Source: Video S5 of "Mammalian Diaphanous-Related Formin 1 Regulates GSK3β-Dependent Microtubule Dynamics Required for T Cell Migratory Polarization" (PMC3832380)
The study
The authors compare cells from mDia1-/- and wild-type mice to test what mDia1, a Rho-regulated cytoskeletal modulator, does in T cell adhesion, migration and polarity and in the microtubule cytoskeleton. Microtubule dynamics were filmed in mouse embryonic fibroblasts (MEFs) rather than T cells.

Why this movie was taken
It is the mutant half of a pair; a separate movie shows wild-type MEFs. MEFs from E13.5 mDia1-/- embryos were plated on ICAM-1 and transfected with EB1-GFP (green), which marks the plus-ends of elongating microtubules. Single panel, live spinning disc confocal imaging with a 60x oil objective, 0.3 s exposures, 2.98 frames per second. The caption gives 5 min of imaging, but the clock printed in this file (red, top right) runs from 0 to about 3 min. The X and Y axis arrows at bottom left are 17 µm each.

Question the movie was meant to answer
How do microtubule plus-ends behave over time in a fibroblast lacking mDia1, and does this differ from wild-type?

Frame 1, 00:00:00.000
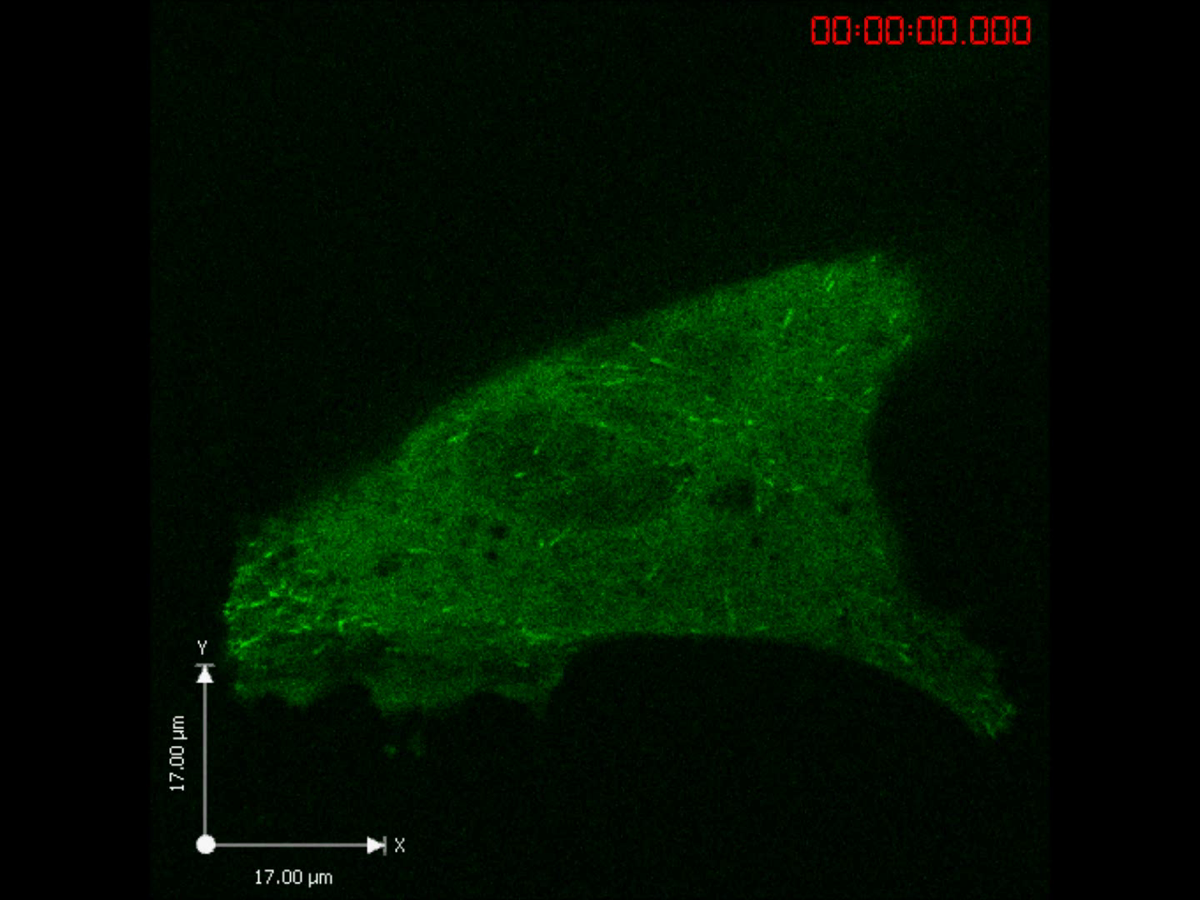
This fibroblast lacks mDia1, a Rho-activated formin that assembles actin filaments and, in other fibroblast work, also helps stabilise microtubules, partly through EB1 and APC. EB1 recognises the freshly added, GTP-like tubulin lattice at a growing microtubule end. It exchanges there within seconds and falls away when growth stops, so each EB1-GFP comet reports an elongating end, while paused, shrinking or stable microtubules stay largely unseen. The experiment asks whether growth speed, direction or persistence changes without mDia1, and only the wild-type movie can settle that.

The cell is spread and polygonal, about 75 µm long, with concave edges strung between protruding corners, as expected of a contractile cell held at its adhesions. Microtubules are clearly polymerising without mDia1: short streaks about 1–2 µm long stand out from a large cytosolic pool of unbound EB1-GFP. They are densest at the broad end, where many lie roughly along the cell's long axis, and others run beside the dimmer oval that is probably the nucleus and into the opposite corners. The thin, scalloped margin beside the broad end holds few comets, so it is probably an actin-rich lamella that few growing ends enter. One frame cannot give their direction or speed.

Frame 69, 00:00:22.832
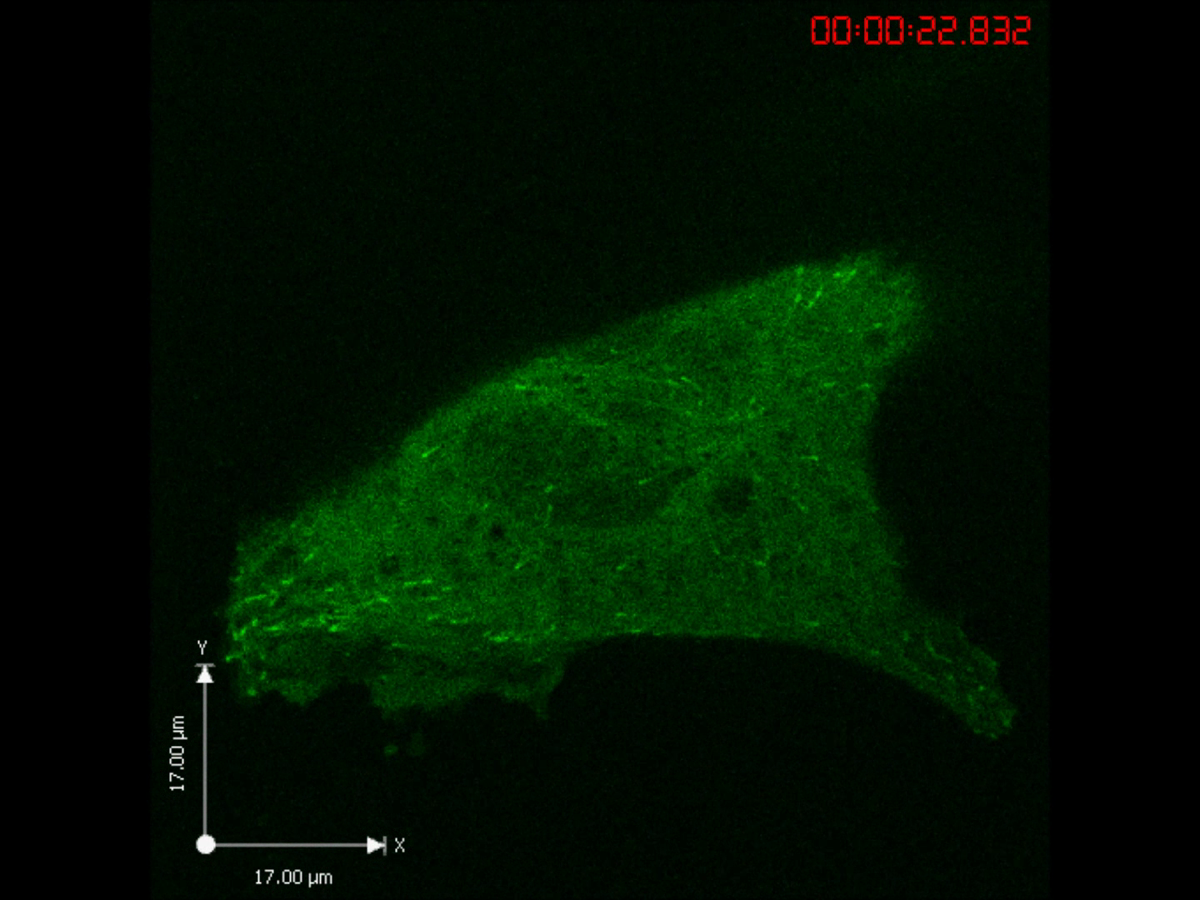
Microtubules keep polymerising throughout this mutant cell, and nearly all the ends near the nucleus grow away from one point beside it, probably the centrosome. Over 23 s the comets there spread outward in several directions at roughly 0.15 µm/s, whereas the scalloped margin and the corners shift by no more than a few tenths of a micrometre, so the ends are growing inside a nearly stationary cell rather than being carried by its movement.

The broad end stays the richest site of growth. By the end, many comets lie nearly parallel in a band beside the thin margin, which still admits few. Microtubules there probably follow a shared track, such as older microtubules or actin bundles, which would mean that alignment at this end does not require mDia1. Over the nucleus, two ends grow side by side toward the broad end, covering about 3 and 4 µm in just over 20 s, or 0.13–0.18 µm/s. Comets also recur in the upper corner, reaching its edge. Whether growth pauses or catastrophes are altered remains unresolved.

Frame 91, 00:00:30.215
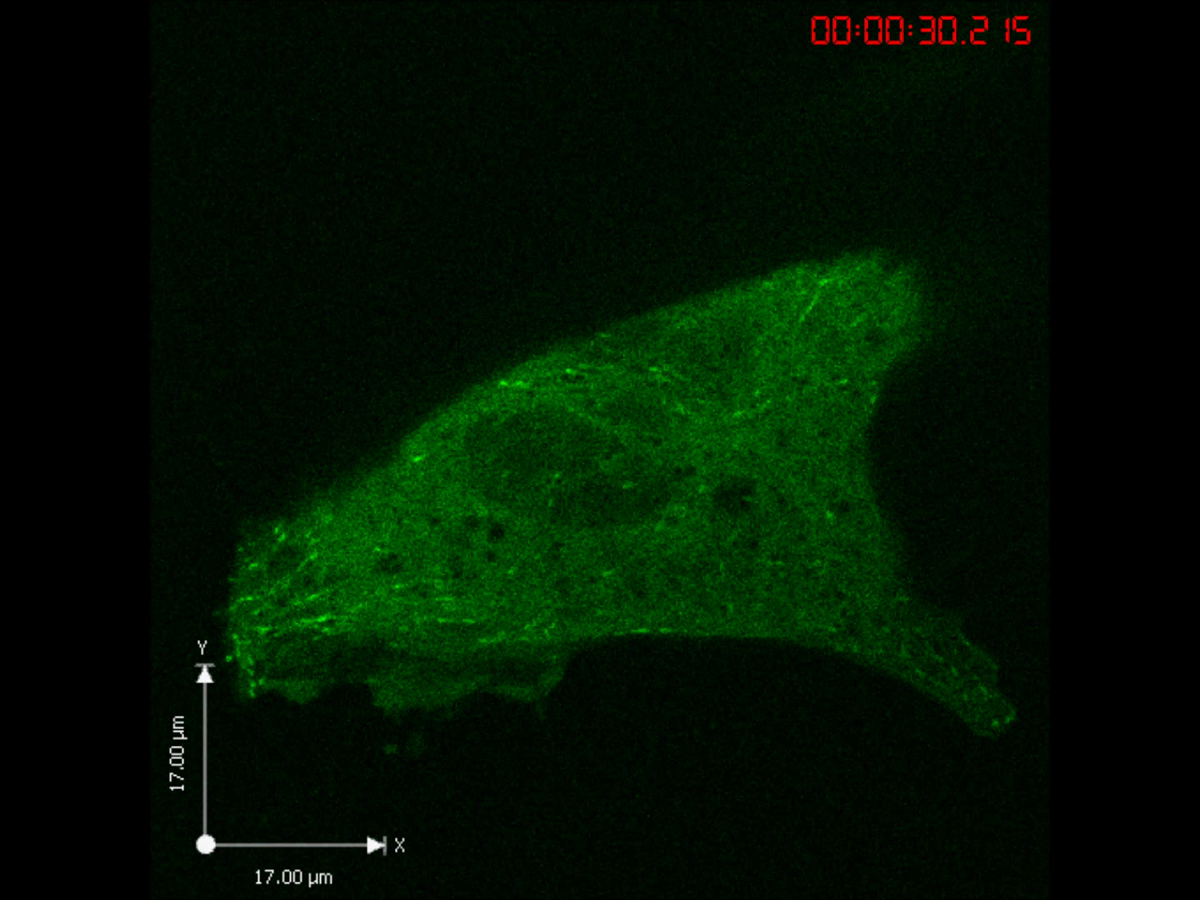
Microtubules at the broad end now fan out over most of its edge instead of concentrating in the band beside the thin margin. Within 7 s, slanted EB1 comets become prominent in the upper part of this end, pointing toward the periphery, while the band itself persists with shifted members. Those shifts run mostly toward the broad edge, so these plus-ends are growing outward.

Small EB1 spots line the lower side edge throughout. Some ends there may be bending along the boundary; others may be short, newly arriving comets. In the upper corner, growth runs both ways. At least two bright comets move back from near the tip toward the cell body, one by about 1.6 µm in 7 s, drawing out the long streak behind the tip, while a fainter one keeps creeping toward the tip. The inward ends probably belong to microtubules that have curved round inside the corner. Without mDia1, microtubules can therefore reach the periphery and some turn back from it, within a nearly unchanged cell outline.

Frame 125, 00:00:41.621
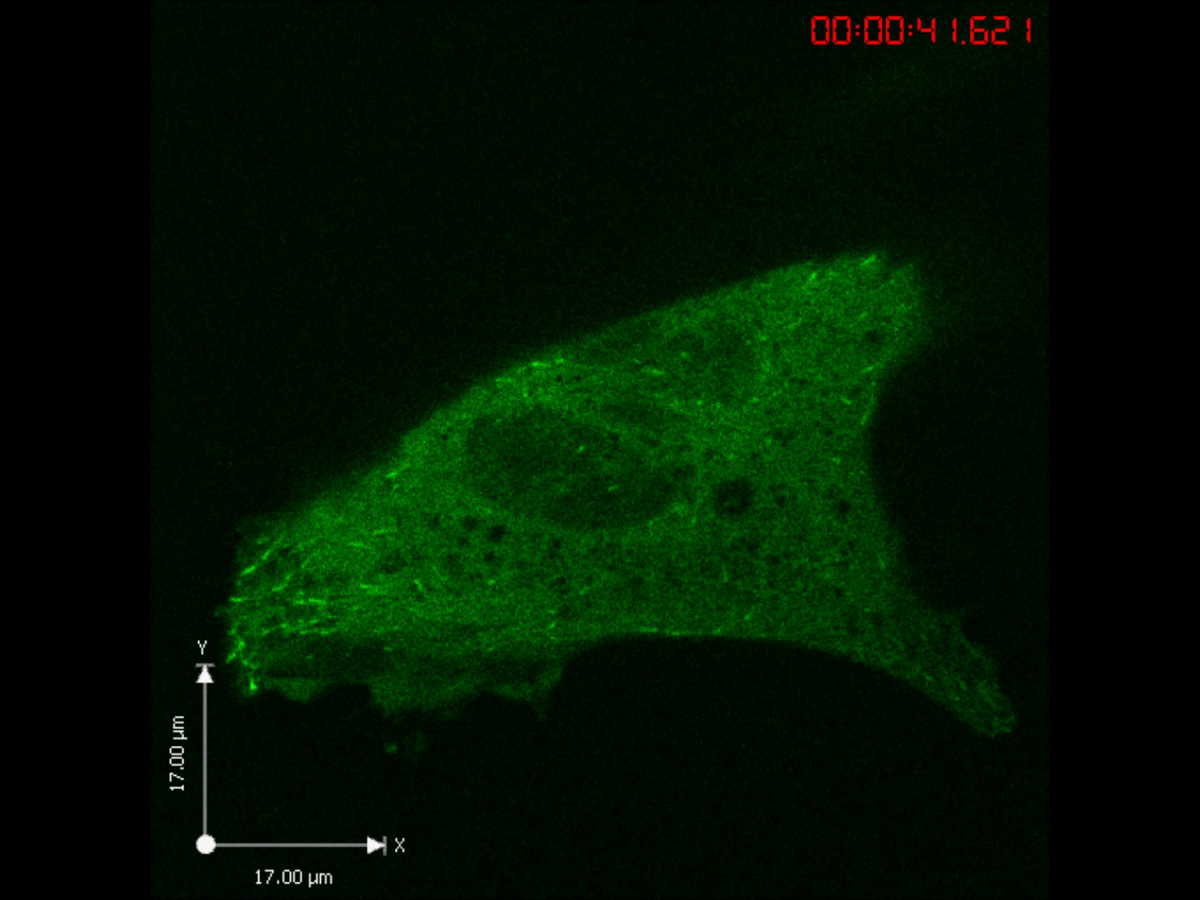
Growing microtubule ends keep arriving at the cell edge, and some of them run along it instead of stopping there. At the broad end, slanted EB1 comets lengthen into a fan reaching the margin. At its lower corner, near the thin lamella, bright streaks lie nearly parallel to the edge throughout, changing shape from second to second. Some ends there are probably deflected along the cortex and keep elongating, since EB1 would leave a stalled end within seconds.

Comets also appear along the concave edge opposite. In the upper corner, one end continues toward the tip at about 0.13 µm/s and brightens as it nears the edge, while another keeps growing inward, about 2.5 µm in 11 s. Beside the nucleus, one isolated comet advances along the side margin toward the broad end, covering about 2.7 µm in 11 s, or 0.24 µm/s. The same end grew at about 0.13 µm/s during the first 23 s, so a single microtubule changes speed without mDia1. Faint streaks converge beside the nucleus around the point from which comets keep spreading, as expected of a centrosome.

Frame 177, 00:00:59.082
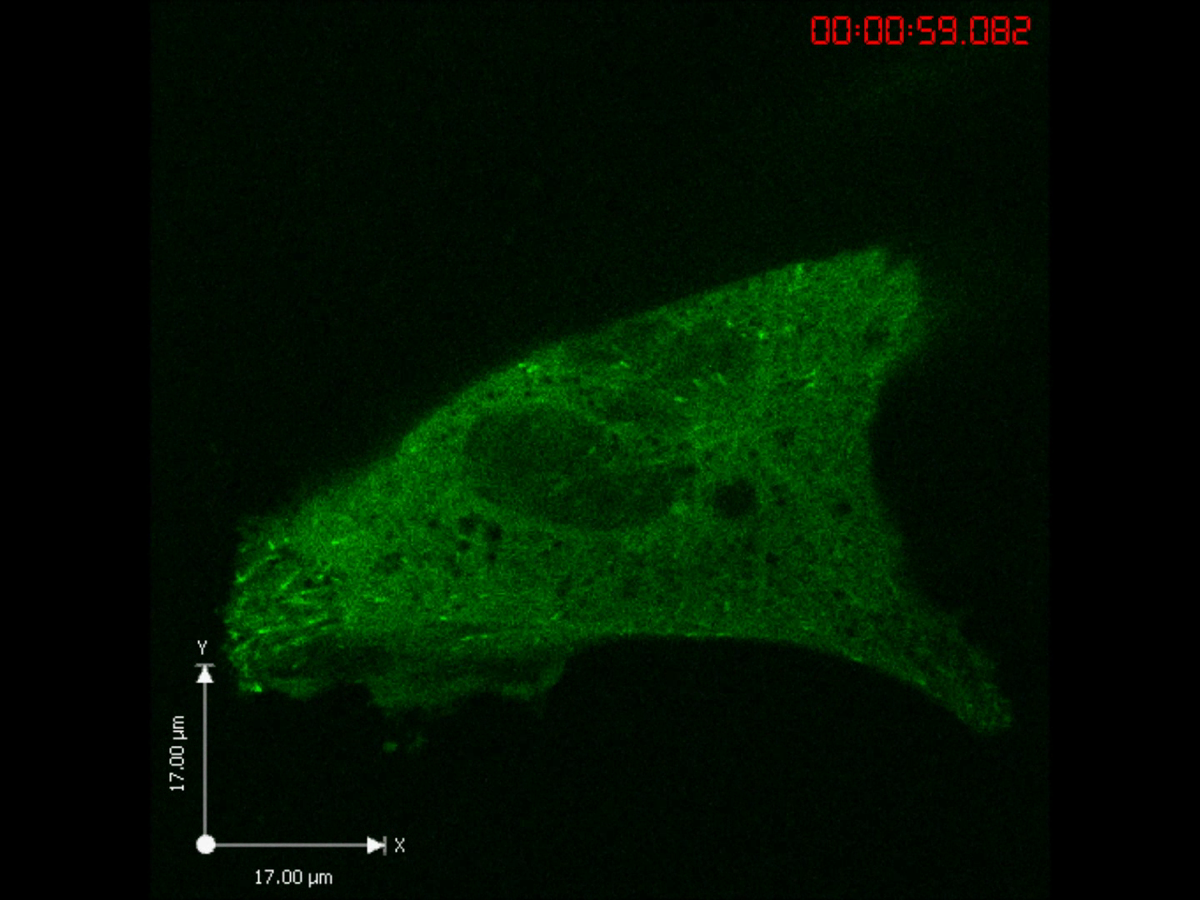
Microtubule growth in this mutant cell stays balanced between ends arriving at the periphery and ends being lost, and the central source is now easier to see. Faint fibres converge beside the nucleus, and most comets around them keep growing outward, at about 0.15 µm/s. This strengthens the case for a centrosome that still organises a radial array without mDia1; weak EB1-GFP binding along microtubule lattices would explain the fibres. The nuclear border also sharpens steadily, so the focal plane is drifting and distant comets may leave view.

At the broad end, the fan persists for the whole 17 s while its individual streaks keep changing, so new ends probably replace those that stop. In the upper corner, the end that crept to the tip lingers at the edge for several seconds, then loses its EB1 by about 0:50, as expected of pause or catastrophe. The side-margin comet slows as it meets the cell edge and fades at about the same time; in other fibroblasts too, growth slows near the margin (PMC4962100). At the concave edge beyond the lamella, one end does the opposite: it grows down to the boundary, turns, and continues along it, direct support for deflection by the cortex. Few ends enter the scalloped margin itself.

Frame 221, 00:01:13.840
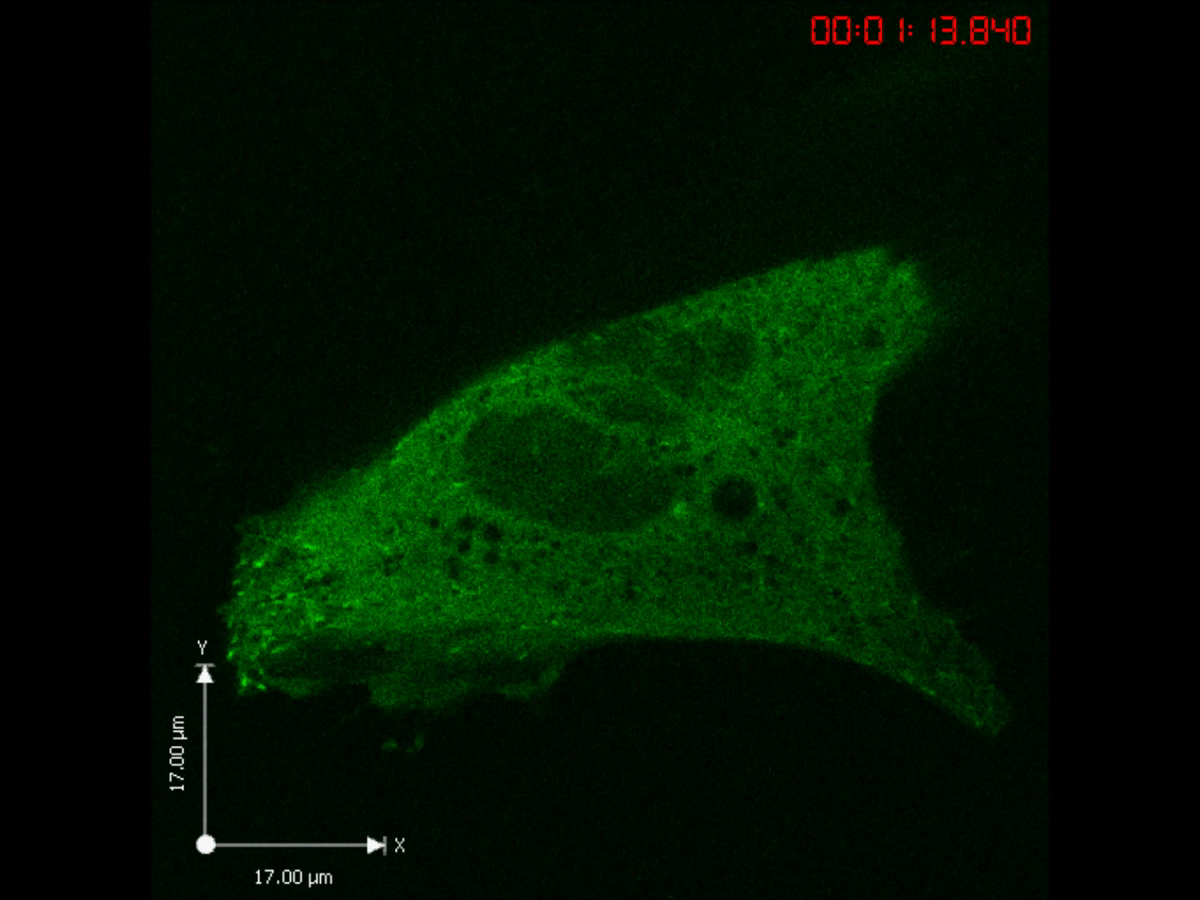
Microtubules keep growing at the broad end, but their EB1 comets change character: the long, slanted, nearly parallel streaks of the fan give way over about 15 s to shorter, denser spots pointing in more varied directions. A comet's length depends on growth speed and on how long the new lattice keeps binding EB1, so shorter comets could mean slower growth, or ends bending and tilting as they meet the edge.

Deeper in the cell, comets thin out along the upper margin and corner, while the radial fibres beside the nucleus are clearest at about 64–69 s and then fade. This loss does not mean growth has stopped: the comets that can still be followed there move outward at about 0.17 µm/s, no slower than before. The nuclear border and vacuole-like spaces have been sharpening since about 0:25 and level off near 1:07, so the focal plane has settled at another level of the thick cell body, which probably removed the comets over the nucleus. The cytosolic EB1-GFP pool remains bright, so bleaching alone is unlikely. Comet counts across this interval are therefore poor evidence about mDia1.

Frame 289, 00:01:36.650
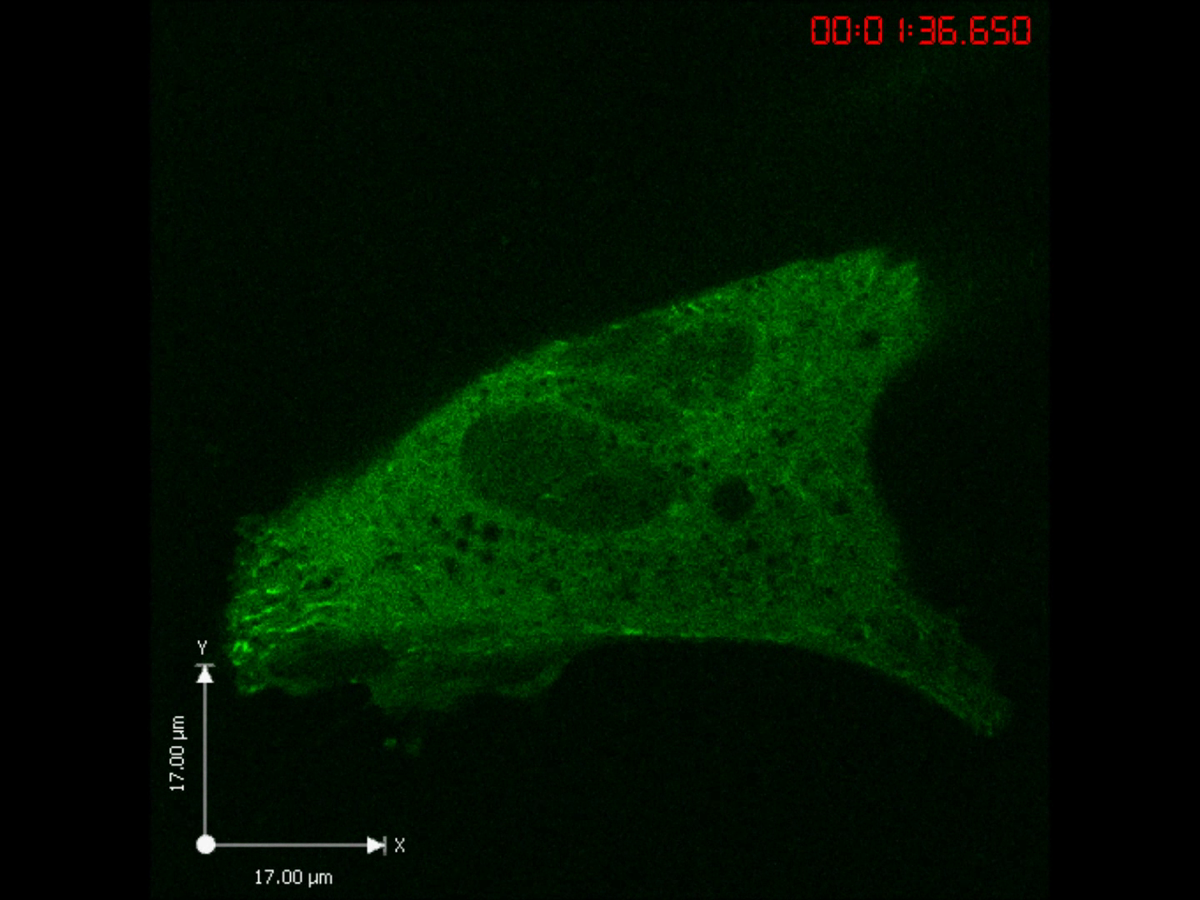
Microtubule ends at the broad end return from short, scattered spots to long, nearly parallel streaks running toward the edge. The change builds from about 1:21, and by the end some streaks are 3–5 µm long, more than a typical EB1 comet. Several ends growing in file along a bundle, or weak EB1 binding to the lattice behind the tip, probably explain that length better than faster growth alone. The nuclear border stays sharp throughout, so a return to the earlier focal plane is an unlikely full explanation. The recovery suggests that the earlier shortening was temporary rather than a lasting slowdown without mDia1.

Growth also continues elsewhere: short comets slant into the upper margin by the end, and streaks enter the tapered corner at about 1:25. Behind the broad end, two neighbouring comets turn onto parallel paths and advance together from about 1:31, the leading one covering roughly 2 µm between 1:25 and 1:36. Their courses bend on the way, so neighbouring ends may be following the same curved track. Fibres converging beside the nucleus become distinct again, most clearly around 1:29, which supports a persistent centrosomal array.

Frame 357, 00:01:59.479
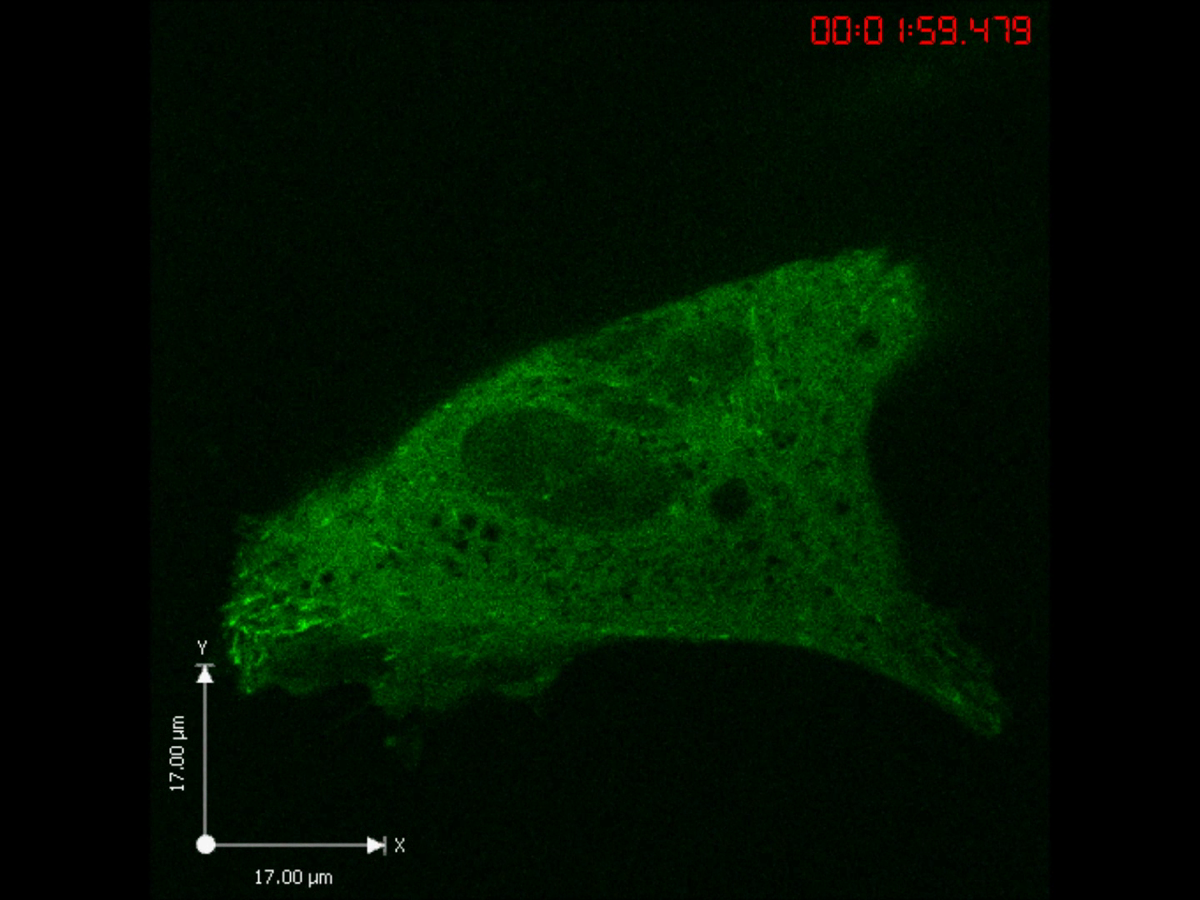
Microtubules at the broad end keep growing to the edge, and many seem to turn when they reach it. From about 1:40, the nearly parallel streaks meet steep streaks that run along the edge at the lower corner, and by 1:48 a long streak appears continuous with one of them. This supports the earlier idea that the cortex deflects growing ends, although separate crossing microtubules could look the same. EB1 marks this corner throughout while the streak pattern keeps changing, so new ends probably replace those that stop.

By 1:59, the brightest growth concentrates again in the band beside the thin margin, while curved streaks at the upper corner of this end have faded. Elsewhere, the bright comets lying along the upper margin disappear by about 1:52, and several streaks align toward the tip of the tapered corner. A single end then grows from the aster side toward that margin at about 0.2 µm/s, trailing a thin line several micrometres long that is probably EB1 bound weakly to the microtubule behind it. Without mDia1, growth thus still reaches several corners, but its local intensity fluctuates.

